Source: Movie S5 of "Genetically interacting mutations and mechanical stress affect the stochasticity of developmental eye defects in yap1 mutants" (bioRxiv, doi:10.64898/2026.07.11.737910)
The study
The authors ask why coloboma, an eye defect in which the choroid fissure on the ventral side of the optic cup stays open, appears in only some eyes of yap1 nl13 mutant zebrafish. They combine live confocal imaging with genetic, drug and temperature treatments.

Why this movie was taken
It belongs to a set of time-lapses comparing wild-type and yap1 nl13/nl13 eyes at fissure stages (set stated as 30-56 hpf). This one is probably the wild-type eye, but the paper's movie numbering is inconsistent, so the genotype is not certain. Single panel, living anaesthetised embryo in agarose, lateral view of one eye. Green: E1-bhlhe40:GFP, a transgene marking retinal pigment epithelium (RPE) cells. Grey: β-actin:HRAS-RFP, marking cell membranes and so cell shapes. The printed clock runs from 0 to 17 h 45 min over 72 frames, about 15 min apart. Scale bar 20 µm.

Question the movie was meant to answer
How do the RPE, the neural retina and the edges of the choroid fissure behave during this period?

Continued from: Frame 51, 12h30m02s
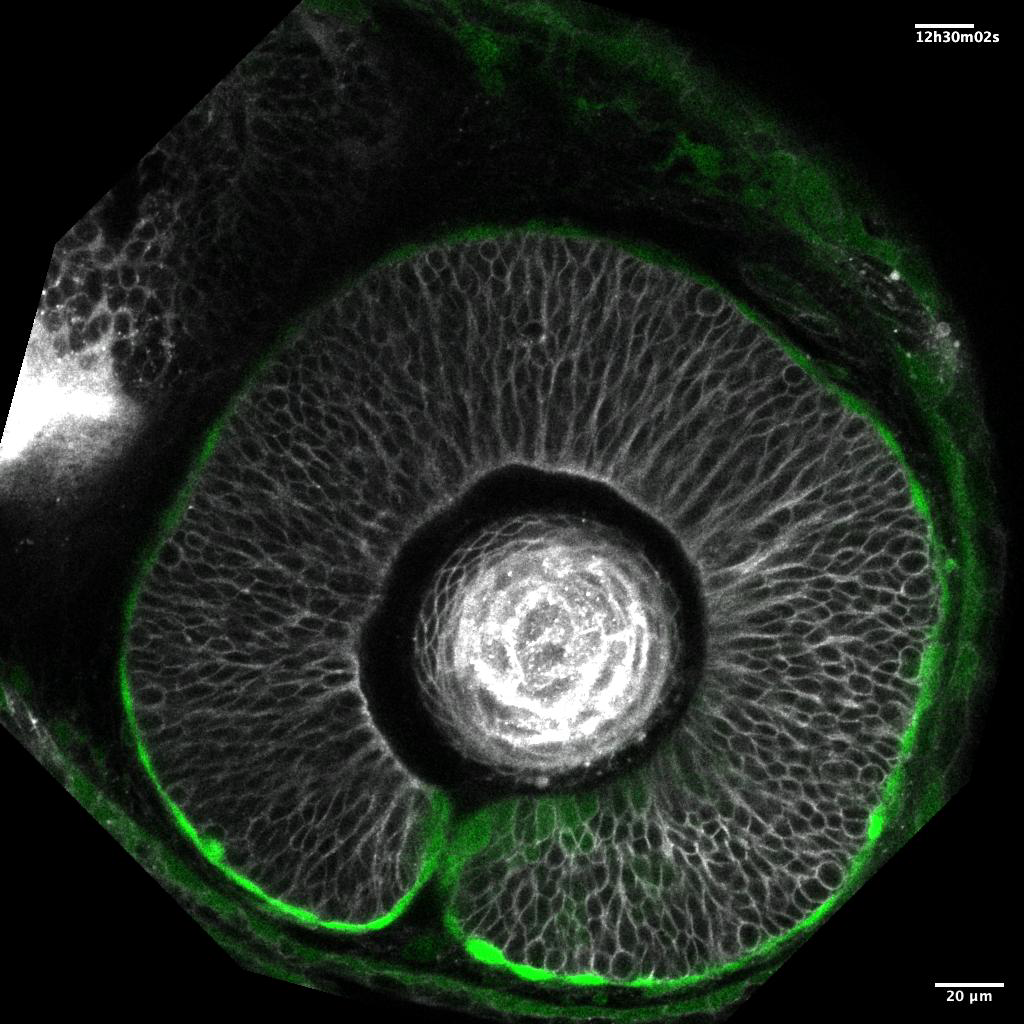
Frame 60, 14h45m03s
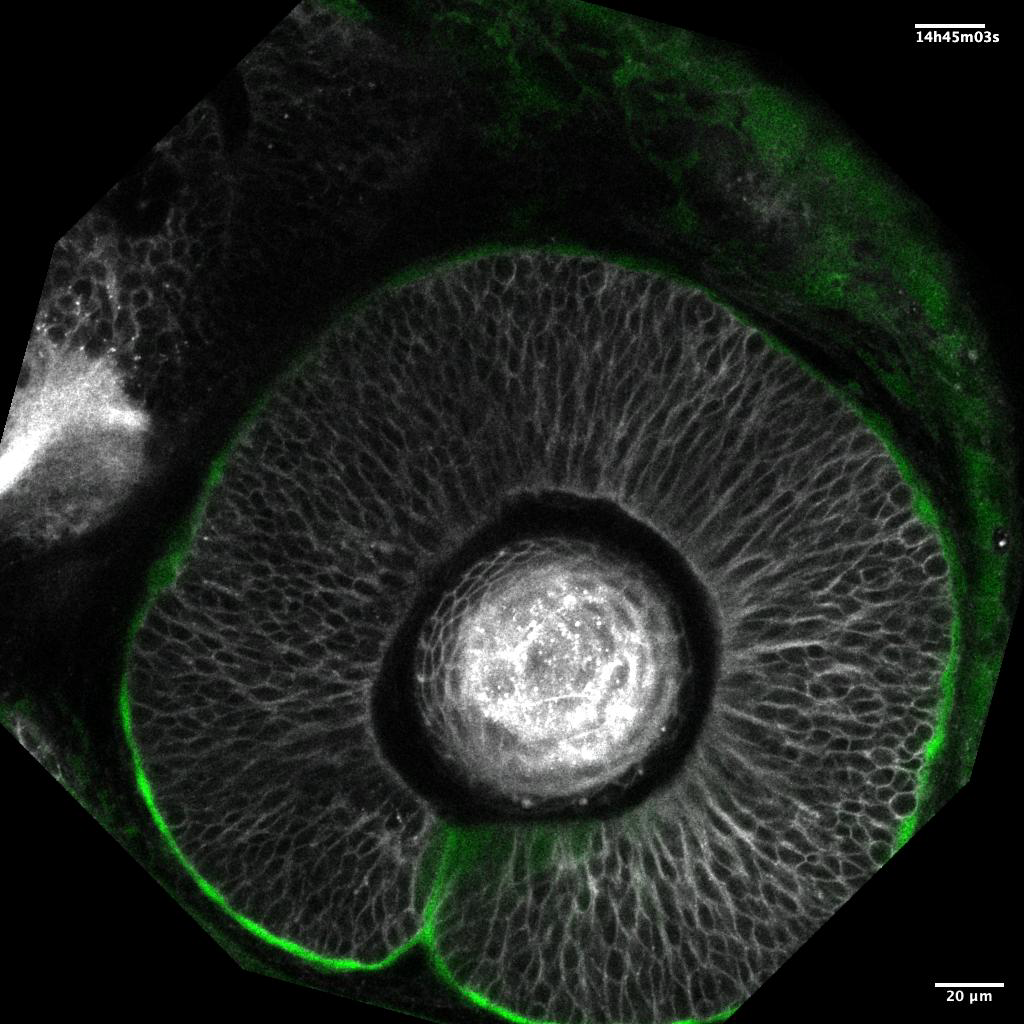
The lips now progress from first contact to a continuous seam. The small notch facing the lens fills by about 13h15-13h30, leaving a nearly smooth retinal inner surface. The outer wedge closes over the same period, the contact front moving outward at about 9 µm per hour. By 13h45 bright RPE from both sides meets at a Y-shaped junction, which then holds its position to 14h45. Contact has lasted more than two hours, which supports real apposition, although the lens section has changed and depth may have drifted.

GFP-positive marginal cells still occupy the seam, bright toward the outer junction and broader and dimmer near the lens. Retina and RPE have therefore not separated into two continuous layers across it. In other work, that follows basement membrane breakdown, which is unlabelled here.

RPE swellings flanking the fissure flatten into thin bands, consistent with continued spreading. Rounded retinal cells persist, mainly on the far-side apical edge. Weak GFP in neighbouring progenitors is now concentrated near the lens. From about 14h00 a small membrane-rich patch forms beside the seam near the lens, in the lip nearer the brain. It could be early neurites or dying-cell fragments.

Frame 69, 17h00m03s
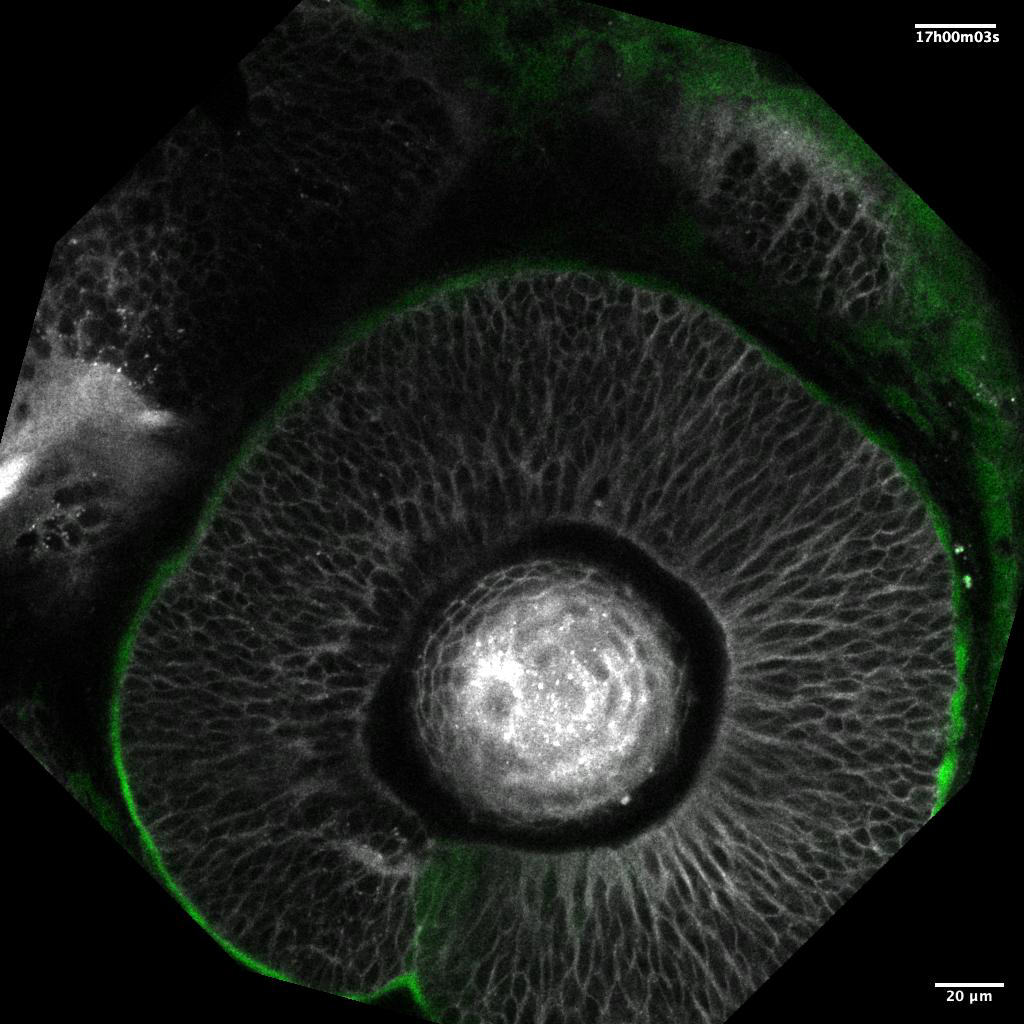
The closed fissure is remodelling toward separate retinal and RPE layers. GFP along the seam falls about threefold between 14h45 and 16h15, most abruptly at its outer end from 15h15 to 15h45, while the flanking RPE stays bright; a thin, faint strand remains at 17h00. Broad, dim GFP also remains in elongated cells toward the lens, mostly on the side farther from the brain. This resembles other zebrafish eyes, where apical junctions retract from the seam toward the outer retina over about 4 h [PMC5826230] and the first-contact cells join the retina [PMC7215994]. Here, RPE-like cells may have moved outward, or seam cells may be losing reporter as they become retina-like; depth drift could also contribute. A membrane boundary and an outer notch remain, so fusion looks incomplete.

A large rounded cell sits against the outer end of the seam at 15h15-15h30, in the lip nearer the brain, and is gone by 15h45. It is probably a dividing cell at the margin.

In the same lip, a membrane-rich arc now separates small rounded cells near the lens from the deeper retina, and it strengthens from about 15h30. It is probably an early ganglion cell cluster with nascent inner plexiform neurites; in zebrafish, retinal neurogenesis begins ventronasally near the optic stalk [PMC8651297]. Fewer rounded cells line the far-side apical surface, perhaps because progenitors are leaving the cycle, though mitotic counts fluctuated earlier.

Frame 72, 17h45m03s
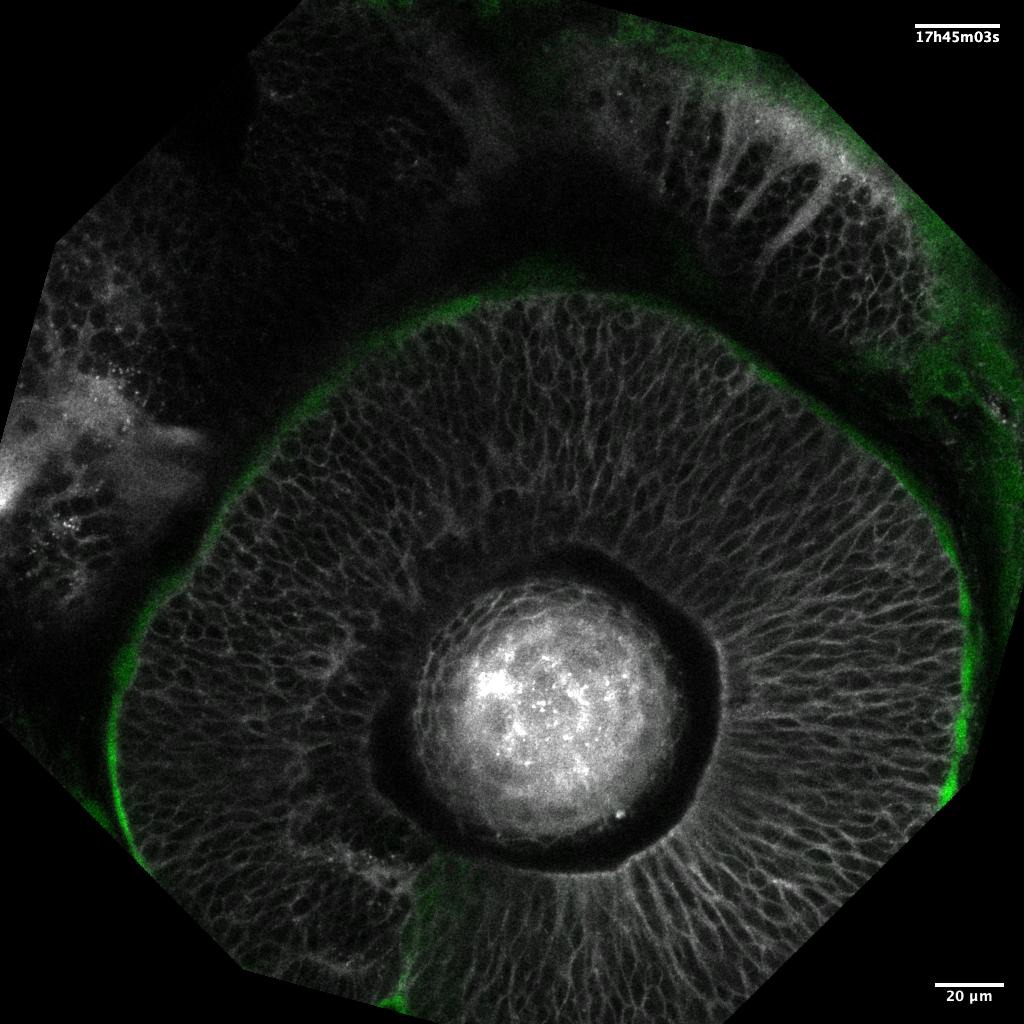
The fissure ends the movie closed but still partly unresolved. A thin GFP-positive strand still runs along the seam, joining the dim patch near the lens to the RPE at the outer junction. It is no brighter than at 16h15-17h00, so the earlier loss of seam signal has not reversed and clearing of the seam is unfinished. RPE-like or marginal cells probably still lie between the retinal lips, so complete fusion is not shown.

Retinal differentiation seems to be extending away from the fissure on the side nearer the brain. The membrane-rich arc beside the seam lengthens, with small rounded cells on its lens-facing side, and similar membrane patches lie higher in that half. This supports nascent neurites beneath young ganglion cells, although the eye has moved in the section. In other zebrafish, ganglion cells start forming this layer at about 42 hpf [PMC8651297], which would fit if the movie began near 30 hpf. The opposite retina keeps its long, radial progenitor shapes, and a few rounded apical cells suggest continued division. Closure fits wild type but cannot establish genotype.

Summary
The optic cup closes its choroid fissure by bringing together two folded margins while its retina grows and its RPE flattens. From 0 h the RPE already surrounds the back of the retina in this section, and bhlhe40:GFP-positive cells line both lips. Retinal progenitors round up and divide apically throughout, and the retina widens from about 199 to 244 µm, though depth drift may contribute. The RPE thins and shows passing swellings that could be nuclei, rounding cells or focus shifts. For about nine hours the lips stay 5-9 µm apart at their closest, but from about 6 h the slit between them becomes longer and more parallel. They draw together from about 9h30 and touch between 11h15 and 12h00, in the inner half of the lips. Contact then extends outward at about 9 µm per hour, giving a continuous seam and a Y-shaped RPE junction by 13h45. Seam GFP falls about threefold between 14h45 and 16h15, but a faint strand remains at 17h45, so separation into continuous retina and RPE is incomplete. A membrane-rich patch beside the fissure, in the half nearer the brain, strengthens from about 15h30 into a probable ganglion cell and neurite layer.

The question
The movie answers this partly. It clearly shows RPE flattening around a proliferating retina (0h-10h15), GFP-positive margins holding apart and then meeting (9h30-12h00), outward zippering (11h15-13h45), and a persistent seam (to 17h45). RPE had largely reached the margins before 0 h, so its main spreading was missed. The cells that meet are the thicker, dimmer marginal lining, while bright, flat RPE meets only at the outer junction. Basement membrane is unlabelled and depth may drift, so fusion, and closure along the whole fissure, are not shown. In two companion time-lapses of similar length, probably of mutants, the lip farther from the brain bulges outward, ventral RPE becomes irregular and the fissure stays open. Closure here therefore fits wild type, but some yap1 mutant eyes also close, so one eye cannot establish genotype or explain coloboma.

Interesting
1. Retinal-layer cells with weak GFP lie mainly in the lip farther from the brain, and one appears to divide into two labelled cells (4h30-4h45). They may have mixed identity or hold inherited reporter; this line also gave a faint, passing signal in early retinal progenitors [PMC8530511]. The asymmetry is fairly certain in this section, the cause is not. Photoconverting single cells and staining for *bhlhe40* and *vsx2* transcripts would distinguish these.

2. In this plane the lips hold apart for hours, then narrow and meet within about two. A closure front arriving along the fissure is the simplest explanation, since zebrafish fissures close like a zipper [PMC5826230]. Growth is unlikely to be the trigger, because fusion proceeds with division blocked, and lips meet on time even when periocular mesenchyme is depleted, although they then fail to fuse [PMC5826230]. Confidence is moderate, because drift could sharpen the timing. Full-depth imaging with laminin and vessel reporters would show whether a front passes this plane.

3. A probable ganglion cell and neurite layer becomes visible beside the seam before the seam has resolved. The two may share timing cues or merely coincide. Eyes whose fissures fail to fuse still send out ganglion cell axons [PMC5826230], so differentiation probably does not need closure. An *atoh7* reporter in eyes with delayed closure would test whether its timing shifts.

